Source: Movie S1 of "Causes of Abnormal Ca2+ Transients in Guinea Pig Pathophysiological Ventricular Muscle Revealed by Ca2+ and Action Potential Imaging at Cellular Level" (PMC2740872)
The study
The authors image calcium and membrane potential one after the other, at the level of single cells, in papillary muscle bundles cut from guinea pig ventricles, to learn how the two signals relate under conditions meant to mimic sustained ventricular tachycardia.

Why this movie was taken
The muscle was loaded with rhod-2 (a calcium indicator, brighter when calcium rises) and di-4-ANEPPS (a voltage dye, recorded separately). It had been field-stimulated at 2 Hz for about 10 min in non-flowing Krebs solution at 25°C, and was then stimulated at 1.67 Hz (one pulse every 600 ms) during this recording. This movie is the rhod-2 signal from cells at the muscle surface, taken with a spinning-disk confocal and a 20x lens, as a single panel in false colour, apparently blue for low and red for high (no colour key is given). No drug was used to block contraction, so the tissue can move. Typical fields are 0.16 x 0.32 mm; typical frame intervals are 8.7 or 17 ms, but which applies here is not stated. No clock or scale bar is visible in the two frames checked.

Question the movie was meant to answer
How does calcium in the muscle cells behave over time and across the field during stimulation at this rate?

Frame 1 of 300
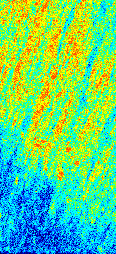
The muscle is a sheet of ventricular myocytes at the surface of a papillary bundle, lying side by side as long parallel strands with narrow, dimmer gaps between some of them, probably clefts or vessels. In healthy ventricle, gap junctions carry each action potential from cell to cell. L-type channels then admit a little calcium, which opens ryanodine receptors on the sarcoplasmic reticulum, and the released calcium drives contraction. SERCA and the sodium-calcium exchanger clear it before the next beat. At fast rates, in cool muscle without flow, reuptake and release recovery can lag, so beats may alternate in size or cells may fall out of step. Pacing every 600 ms after ten minutes at 2 Hz tests whether these cells still release calcium uniformly and on every beat.

Rhod-2 is moderate to high along most strands, patchy within and between them, and low in a broad region toward one end. That could be cells at lower calcium, but uneven dye loading, or tissue curving out of focus, would look the same. The small bright spots may be dye concentrated in nuclei or mitochondria. One frame cannot separate resting brightness from a transient, so whether the muscle is at rest or mid-beat remains open.

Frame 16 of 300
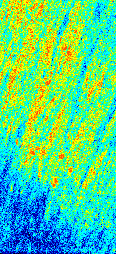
The myocytes are most likely late in a beat: calcium is draining from the cytosol and the bundle is relaxing. Rhod-2 falls slightly along most strands, with fewer of the highest-signal patches and no upstroke, so no new release has begun in these cells. In working ventricle, SERCA and the sodium-calcium exchanger produce this kind of decline. The drop is small, though, and movement through the focal plane could account for part of it.

The tissue barely moves at first, then shifts obliquely, partly along the fibres, faster in the second half of the interval. Bright spots keep nearly the same spacing, so this patch is mostly carried along by length changes elsewhere. Relaxation would fit, since force outlasts the calcium peak, but the direction alone cannot prove it.

The spots persist and travel with their cells, as nuclei or dye-rich organelles would, unlike brief calcium sparks. The low-signal region's edge travels too, so it belongs largely to the tissue rather than uneven illumination. Fifteen frames cover about 130 or 255 ms, less than one pacing cycle.

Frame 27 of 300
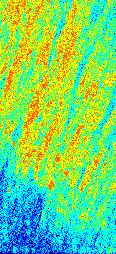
The myocytes have just begun a new beat. Rhod-2 stays near its low diastolic level through frame 26, then jumps in the last frame, within about 9 or 17 ms, in strands throughout the field. Such a fast, shared rise fits an action potential opening L-type channels and triggering ryanodine-receptor release in all the cells nearly together. No wavefront is resolved, but none would be expected: conduction in healthy ventricle crosses 0.3 mm in about a millisecond.

The muscle's drift slows and almost stops before the upstroke, supporting the earlier reading of late relaxation. Bright spots hardly move as rhod-2 rises, so calcium leads visible shortening and a focus shift is an unlikely cause. The clefts stay comparatively dim.

The low-signal region also brightens modestly, so its cells may be poorly loaded or out of focus rather than silent, though stray light from neighbours could contribute. Whether this is the peak, or every cell releases equally, remains open.

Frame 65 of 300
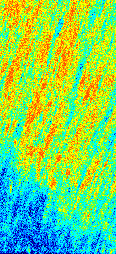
The myocytes complete a strong contraction and most of its relaxation, then release calcium again, far more weakly. Along the well-labelled strands rhod-2 climbs to a plateau within about eight frames, stays high to about frame 51, then falls quickly; the display ceiling flattens this plateau. Cells toward the low-signal end peak by about frame 31 and then dim, because they clear calcium sooner or because contraction shifts them out of focus.

The tissue first jerks away from its low-signal end for two or three frames, then sweeps toward that end, farthest out near frame 48, roughly 65 µm if the field is of typical size, and returns by a different path. This order fits calcium binding troponin and cross-bridges building force, followed by SERCA and sodium-calcium exchange. The apparent filling of the low-signal region is mainly well-labelled cells carried into it.

From frame 63, with calcium still above its resting level, rhod-2 edges up again across most of the field, by roughly a tenth of the first rise. The spacing is 36 frames. The study's separate voltage recording at this pacing rate shows an action potential every 36 frames, so frames are probably about 17 ms apart and this is the next stimulus. A strong release followed by a weak one suggests calcium alternans, which incomplete refilling or refractory release sites can produce (PMC5071909).

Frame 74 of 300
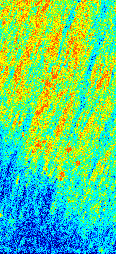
The myocytes are clearing the calcium of the weak second release, while the bundle makes a small mechanical response of its own. Rhod-2 drops modestly along most strands, including those beside the low-signal region, and no new upstroke appears. The tissue first moves quickly away from its low-signal end, finishing the recoil of the strong contraction, then slows to a mostly sideways creep. That sideways motion began at the weak release, about frame 63, and is still under way. It is therefore probably a weak contraction driven by the second stimulus, mainly in muscle elsewhere, because this patch shows no resolvable shortening. Bundle settling could add to it, and a focus change could add to the dimming.

The compact bright spots travel with their cells and stay bright as the strands around them dim, so they probably hold dye in nuclei or mitochondria.

At about 17 ms per frame the next stimulus is due near frame 99. If strong and weak releases alternate, that one should be strong.

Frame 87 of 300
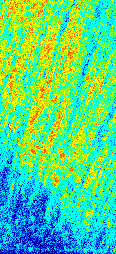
The myocytes are finishing the weak beat: rhod-2 slips lower along most strands toward its diastolic level, with no upstroke, as expected while SERCA and the sodium-calcium exchanger clear the cytosol. Movement through focus could contribute to so small a drop.

The sideways creep reaches its limit near frame 78, about 15 frames or a quarter of a second after the weak release. The tissue pauses there, then slides back obliquely toward its low-signal end, gathering speed. No calcium rise precedes the slide, so it is unlikely to be a new contraction here. The compact bright spots keep nearly the same spacing, so this patch is carried. An excursion that starts with the weak release and then reverses is probably a weak contraction elsewhere in the bundle, now relaxing, although passive settling remains possible.

The same pause and slide occurred about 72 frames ago, before the first upstroke, so the movie probably opened late in another weak beat. The low-signal cells stay dim. Whether strong and weak beats truly alternate will show at the next release.

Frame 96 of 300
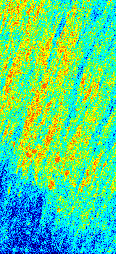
The myocytes are at end-diastole, and the next release is not yet evident. Rhod-2 stays near its low level along the strands, differing between neighbouring frames by no more than flicker. Calcium influx and removal are probably close to balance. Because the last release was weak, the sarcoplasmic reticulum and its release channels have probably had longer to refill and recover.

The oblique slide that began in the last interval runs fastest at first, then slows until the tissue is nearly still. The compact bright spots keep almost the same spacing, so this patch is carried rather than shortened. The low-signal region shifts because its edge travels with the tissue, with no sign of its cells changing calcium.

The same slowing came just before the first upstroke, so the muscle seems to have returned to the same mechanical phase. At about 17 ms per frame the next stimulus is due near frame 99, so nothing is late.

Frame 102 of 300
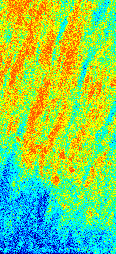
The myocytes have started their next strong beat, and calcium release is again shared across the field. Rhod-2 is still low at first, then climbs over about four frames, some 70 ms, in strands throughout the field before levelling off. No cell-to-cell wave is resolved. The strands brighten while the compact bright spots are nearly stationary, so the early rise reports calcium rather than a focus shift; movement follows one or two frames later, as expected while cross-bridges build force.

That movement is oblique and away from the low-signal end, opposite to the main sweep and like the jerk that opened the first strong beat. The spots keep nearly the same spacing, so this patch is probably being pulled by stronger shortening elsewhere.

The low-signal region brightens before it shifts much, favouring poorly loaded or out-of-focus responding cells, although stray light remains possible.

Release comes about 36 frames after the weak one and 72 after the first. The large rise therefore follows a weak beat, as alternans predicts: a small release probably leaves more calcium stored and more release sites recovered.

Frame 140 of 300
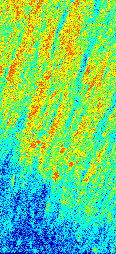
The myocytes complete a second strong contraction and most of its relaxation, then answer the following stimulus weakly once more. Rhod-2 climbs further at first and stays high along the well-labelled strands to about frame 123, then falls rapidly as SERCA and the sodium-calcium exchanger clear the cytosol. The initial pull away from the low-signal end reverses. The tissue sweeps toward that end, is farthest out near frame 120, late in the high-calcium phase, and recoils as rhod-2 drops, by a different path. Force therefore seems to lag calcium, although focus changes may distort the signal.

Tissue near the low-signal end draws together along the fibres by roughly a tenth during the sweep, so these cells probably shorten, while most of the displacement is imposed from elsewhere. The apparent filling of the low-signal region is again mostly well-labelled cells carried in.

Near frame 136 rhod-2 edges up briefly in most of the field, though the tissue is still recoiling. Like the small rise one cycle earlier, it comes about 36 frames after the strong release, and the sideways drift starts with it. Strong, weak, strong, weak is the pattern of calcium alternans. Each stimulus still appears to trigger release, so weak response rather than failed capture is the likelier explanation.

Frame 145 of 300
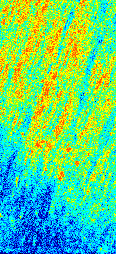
The myocytes are in the decline of the weak beat, with calcium draining slowly back toward its diastolic level. Rhod-2 along the strands stays close to its earlier level, at most slightly lower by the end, and there is no new upstroke. SERCA and the sodium-calcium exchanger are probably removing what is left of the strong transient together with the small amount added by the weak release.

The tissue keeps creeping sideways at a modest pace that eases toward the end. Most of this motion is across the fibres, and the bright spots keep their spacing, so these cells are not themselves visibly shortening or lengthening. The creep began with the weak release, so it is probably a small contraction of muscle elsewhere pulling or rolling the bundle, though passive settling is not excluded. The low-signal region's edge travels with it.

The same sideways creep with fading rhod-2 came about 72 frames earlier, after the previous weak release. The mechanics therefore repeat every second stimulus, as mechanical alternans would.

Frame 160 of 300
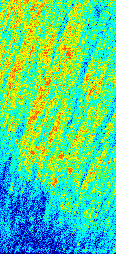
The myocytes are in diastole again, between paced releases, with little calcium left to clear. Rhod-2 falls only slightly along most strands, and part of that could be tissue moving through focus. No upstroke appears, and no strand flares alone or passes a wave to its neighbours. In other ventricular muscle, an overloaded sarcoplasmic reticulum can leak such waves between beats. Their absence here suggests release is still tied to the stimulus, although sparks would be lost in this noise.

The sideways creep has ended: the tissue pauses for about five frames, then slides obliquely toward the low-signal end, gathering speed. All the compact bright spots move by nearly the same amount, so this patch is carried, probably as muscle elsewhere finishes lengthening or the bundle settles.

The same pause and slide came about 72 frames ago and before the first upstroke. This third recurrence shows that late diastole repeats mechanically, and predicts a release near frame 170.

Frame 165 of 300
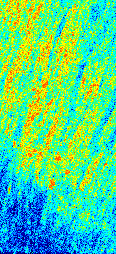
The myocytes remain in late diastole, with sarcoplasmic reticulum release still off and cytosolic calcium near its floor. Rhod-2 varies along the strands by no more than flicker, and no cell or cluster fires early. Influx and leak are probably close to balanced by SERCA and the sodium-calcium exchanger.

The oblique slide toward the low-signal end slows steadily and is almost finished by frame 165, having carried the tissue about 5 µm in this interval if the field is of typical size. The compact bright spots and the clefts move together, so this patch is still being carried, with no resolvable length change of its own. Such motion without a calcium rise fits the end of relaxation elsewhere, probably after the weak beat, better than new contraction here.

The low-signal cells stay dim, their edge moving with the tissue. The same slowing preceded both earlier strong upstrokes, so the mechanical phase fits a release a few frames away.

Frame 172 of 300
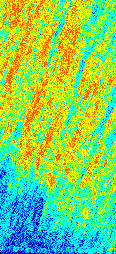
The myocytes fire their third strong release of the movie, on schedule and again together. Rhod-2 stays at its diastolic floor until frame 170, then jumps over the last two frames (about 35 ms) in strands across the whole field. No cell visibly lags or leads, as expected if each action potential triggers ryanodine-receptor release almost at once everywhere.

The late-diastolic slide fades to near stillness before the upstroke, as it did before the first two strong beats. The first bright frame comes with the compact spots essentially in place, so that rise reports calcium. Only in the next frame does the tissue jerk away from its low-signal end, as on both earlier strong beats, probably pulled by early force from muscle elsewhere. The low-signal region also brightens before it moves, again favouring weakly reporting rather than silent cells, though stray light could contribute.

The release comes about 36 frames after the weak one and 72 after the last strong one. Timing is regular at the stimulus rate, while size again switches from weak to strong.

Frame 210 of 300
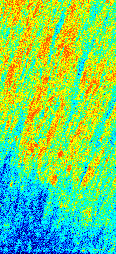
The myocytes complete their third strong contraction, and the next stimulus again draws only a weak release. Rhod-2 climbs further after release, stays high along the well-labelled strands for about 20 frames, then drops over the next dozen, as expected when SERCA and the sodium-calcium exchanger overtake release. The tissue sweeps toward its low-signal end, first obliquely and then along the fibres. It is farthest out near frame 192, while rhod-2 is still high, and recoils by a different path, again suggesting that force lags calcium. Tissue near that end draws together along the fibres by roughly a tenth at the peak, so these cells probably shorten, although most of the displacement comes from elsewhere.

At frame 207, still in mid-recoil, rhod-2 rises briefly in most of the field. Returning tissue would by itself carry bright cells out of view, so this small rise is more likely calcium than motion. It is clearest toward the low-signal end, where it reaches about a fifth of the strong rise on the display scale, and slight in the well-labelled strands farthest away. Those strands sit near the display ceiling at the strong peak, so true ratios are uncertain.

Three strong releases have each been followed 36 frames later by a weak one, so the muscle is in stable calcium alternans.

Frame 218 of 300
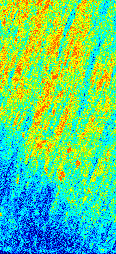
The myocytes are clearing the calcium of their third weak release as the bundle responds mechanically. Rhod-2 slips a little lower along most strands, with no new upstroke and no cell firing alone, as expected while SERCA and the sodium-calcium exchanger remove the remainder. Some of this small drop could be a focus change.

The tissue first recoils quickly away from its low-signal end for about three frames, then only creeps sideways. The compact bright spots keep nearly the same spacing, so this patch is still carried. The sideways motion started with the weak release, so a small contraction elsewhere probably drives it while the strong contraction's recoil ends. A small bright streak at the low-signal margin persists and travels too, as a dye-rich structure would, unlike a spark.

The same switch from recoil to creep came about 72 and 144 frames ago, so the weak beats also repeat closely. The next stimulus is due near frame 242 and should draw a strong release.

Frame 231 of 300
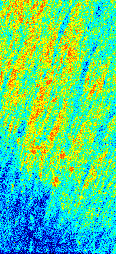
The myocytes are late in the third weak beat, with no release and cytosolic calcium edging down toward its floor. Rhod-2 dims slightly along most strands. Part of this probably reflects SERCA and the sodium-calcium exchanger clearing the tail of the transient, but some of the dimming comes while the tissue is moving, so a focus change may contribute. The small streak at the low-signal margin persists as it travels, only flickering in brightness, which fits a stable, dye-rich structure.

The sideways creep dies out and the tissue is nearly still until about frame 222. It then slides obliquely toward its low-signal end and across the fibres, gathering speed. The compact bright spots and clefts move almost equally, so this patch is still carried, probably as the small contraction elsewhere relaxes or the bundle settles.

This is the fourth time this slide has appeared, again about 72 frames after the last. Diastolic mechanics therefore remain regular, and a strong release is still expected near frame 242.

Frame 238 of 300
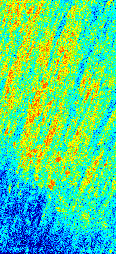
The myocytes are at end-diastole before the fourth strong beat, with sarcoplasmic reticulum release still off. Rhod-2 stays near its floor along the strands, varying only by flicker, and no cell fires early. Calcium leak and entry are probably close to balanced by SERCA and the sodium-calcium exchanger.

The oblique slide toward the low-signal end runs fastest over the first two frames, then slows markedly and is almost finished by the end. The compact bright spots and the clefts move together, so this patch is still mainly carried, most likely as muscle elsewhere finishes relaxing or settling. The same slowing preceded all three earlier strong upstrokes, so the mechanical phase again fits a release near frame 242.

The small streak at the low-signal margin persists as it travels with the tissue, which again fits a stable, dye-rich structure.

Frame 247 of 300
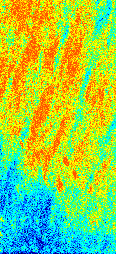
The myocytes fire their fourth strong release on schedule, again together in strands across the whole field. Rhod-2 stays at its floor through frame 241, is clearly higher by 243 and keeps climbing to 247, as expected when ryanodine-receptor release outpaces removal. It comes about 36 frames after the last weak release and 72 after the last strong one. The muscle has therefore answered each stimulus at a regular time but with alternating size. Whether this beat matches the other strong ones awaits its peak and decline.

The compact bright spots are still in place when rhod-2 first rises. They then move quickly away from the low-signal end for about two frames, and by 247 have swung back and sideways. Early force elsewhere probably pulls this patch first, before the main sweep takes over. Their spacing along the fibres shrinks slightly, a hint that these cells also begin to shorten.

The low-signal region brightens before it moves, but the clefts brighten too. That makes stray light from neighbours a strong possibility, so a response by cells there is unproven.

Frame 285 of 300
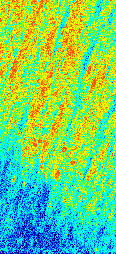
The myocytes complete their fourth strong contraction, then give a fourth weak release during its recoil. Rhod-2 keeps climbing after 247, stays high along the well-labelled strands through about 266 and falls mostly by 276, as expected once SERCA and the sodium-calcium exchanger outpace release. It then turns up slightly at 279 to 280 in most of the field, about 36 frames after the strong release, and declines again. Four strong and four weak releases in strict order make stable calcium alternans the best reading. The four strong peaks look alike, though the display ceiling and motion could hide small differences.

The tissue sweeps toward its low-signal end, fastest at first, and is farthest out near 264, about 0.36 s after release, as in the earlier strong beats. It recoils by a different path and, from the weak release on, also drifts sideways, so it is still moving at 285.

The tissue near the low-signal end draws together along the fibres by roughly a tenth during the sweep and spreads again on recoil. These cells therefore probably shorten too, although tilting could contribute. Most of the displacement still comes from elsewhere.

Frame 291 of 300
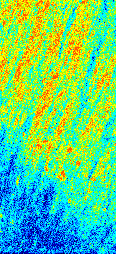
The myocytes are in the decline of their fourth weak beat, with most of the calcium already cleared. Rhod-2 along the strands stays near its level at 285 or slips slightly lower, with no upstroke, as expected while SERCA and the sodium-calcium exchanger remove the remainder. Focus changes could account for so small a drop.

The fast recoil has given way to a creep mainly across the fibres, roughly 7 µm if the field is of typical size, easing toward the end. The compact bright spots keep their spacing, so these cells have probably finished re-lengthening. The creep began with the weak release, so a small contraction elsewhere is probably pulling the bundle, with settling as the alternative. A bright spot appearing at the field's edge within the low-signal region from 288 then moves with the tissue, so it was probably carried into view rather than being a spark.

The same creep followed each earlier weak release. The next stimulus is due near frame 314, so no further release should be recorded.

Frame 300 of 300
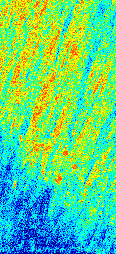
The myocytes end the movie late in their fourth weak beat, with sarcoplasmic reticulum release off. Rhod-2 stays near its low level along the strands or slips marginally lower, a change that clearance of residual calcium or a focus shift could explain. No cell fires early.

The sideways creep has stopped. The tissue is nearly still until about frame 295, then slides obliquely toward its low-signal end, gathering speed. The compact bright spots keep their spacing, so muscle elsewhere is probably relaxing or settling and carrying these cells. The spot at the field's edge disappears by 299 as the tissue slides that way, supporting a structure carried through view rather than a spark.

This is the fifth such slide, again about 72 frames after the last. Across the movie, four strong releases shared throughout the strands have each been followed 36 frames later by a weak one. With the separate voltage recording showing an action potential every 36 frames, this is best read as 2:1 alternation of calcium release with every stimulus captured. Motion and the display ceiling still limit how well the small and large transients can be compared.

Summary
Each action potential should open L-type calcium channels and trigger ryanodine-receptor release; calcium then activates the myofilaments until SERCA and the sodium-calcium exchanger clear it. In this movie the cells released calcium strongly on one stimulus and weakly on the next. Strong releases came near frames 27, 99, 171 and 243, and weak ones near 63, 136, 207 and 280. The study's separate voltage recording at the same pacing rate shows an action potential every 36 frames, so frames are probably about 17 ms apart and strong releases about 1.2 s apart.

After each strong release, rhod-2 stayed high for over 20 frames in the well-labelled strands. The tissue jerked away from its low-signal end, swept toward it, was farthest out about 21 frames (0.35 s) after release, and recoiled. The weak release came during the recoil. The tissue then moved sideways, paused, and slid back before the next strong release. No wave or early firing was resolved.

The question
Largely answered. Over time, calcium alternates 2:1: four strong rises, each followed by one roughly a tenth as large on the display scale. These eight are the only clear upward steps when the tissue is followed as it moves. Strong beats resemble one another, and rhod-2 returns to a similar level before each, so no diastolic build-up appears.

Across the field, strong rises are shared within a few frames. No region is seen alternating in the opposite order. The weak rise is uneven: about a fifth of the strong one toward the low-signal end, and slight or absent in some strands farthest away. In the voltage recording, action potentials appear at every stimulus with only small differences in duration, so failed capture is unlikely, though calcium and voltage were not recorded together. Motion, focus and the display ceiling make exact ratios unreliable.

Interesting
First, stable calcium alternans at only 1.67 Hz, in cool muscle without flow, with action potentials preserved, points to calcium cycling. In models, refractory release sites dominate at fast rates, and steep dependence of release on store content with slow SERCA at normal or slow rates (PMC5071909). I am confident of the alternation, not the cause. Measuring store calcium before strong and weak beats, and restoring flow or warming, would separate these.

Second, each weak release is followed by a sideways excursion that reverses before the next strong release (about frames 63–94, 135–165 and 207–238, and again from 279). This is probably a weak contraction elsewhere in the bundle and its relaxation. The timing is clear; the cause is only moderately likely, since settling could contribute. Wide-field imaging with and without blebbistatin would test it.

Third, cells toward the low-signal end peak within about five frames of a strong release and then dim, while strands farther away stay high. They may clear calcium faster, or leave the focal plane as they shorten by roughly a tenth. Confidence in a true difference is low; repeating the recording with contraction blocked would decide.

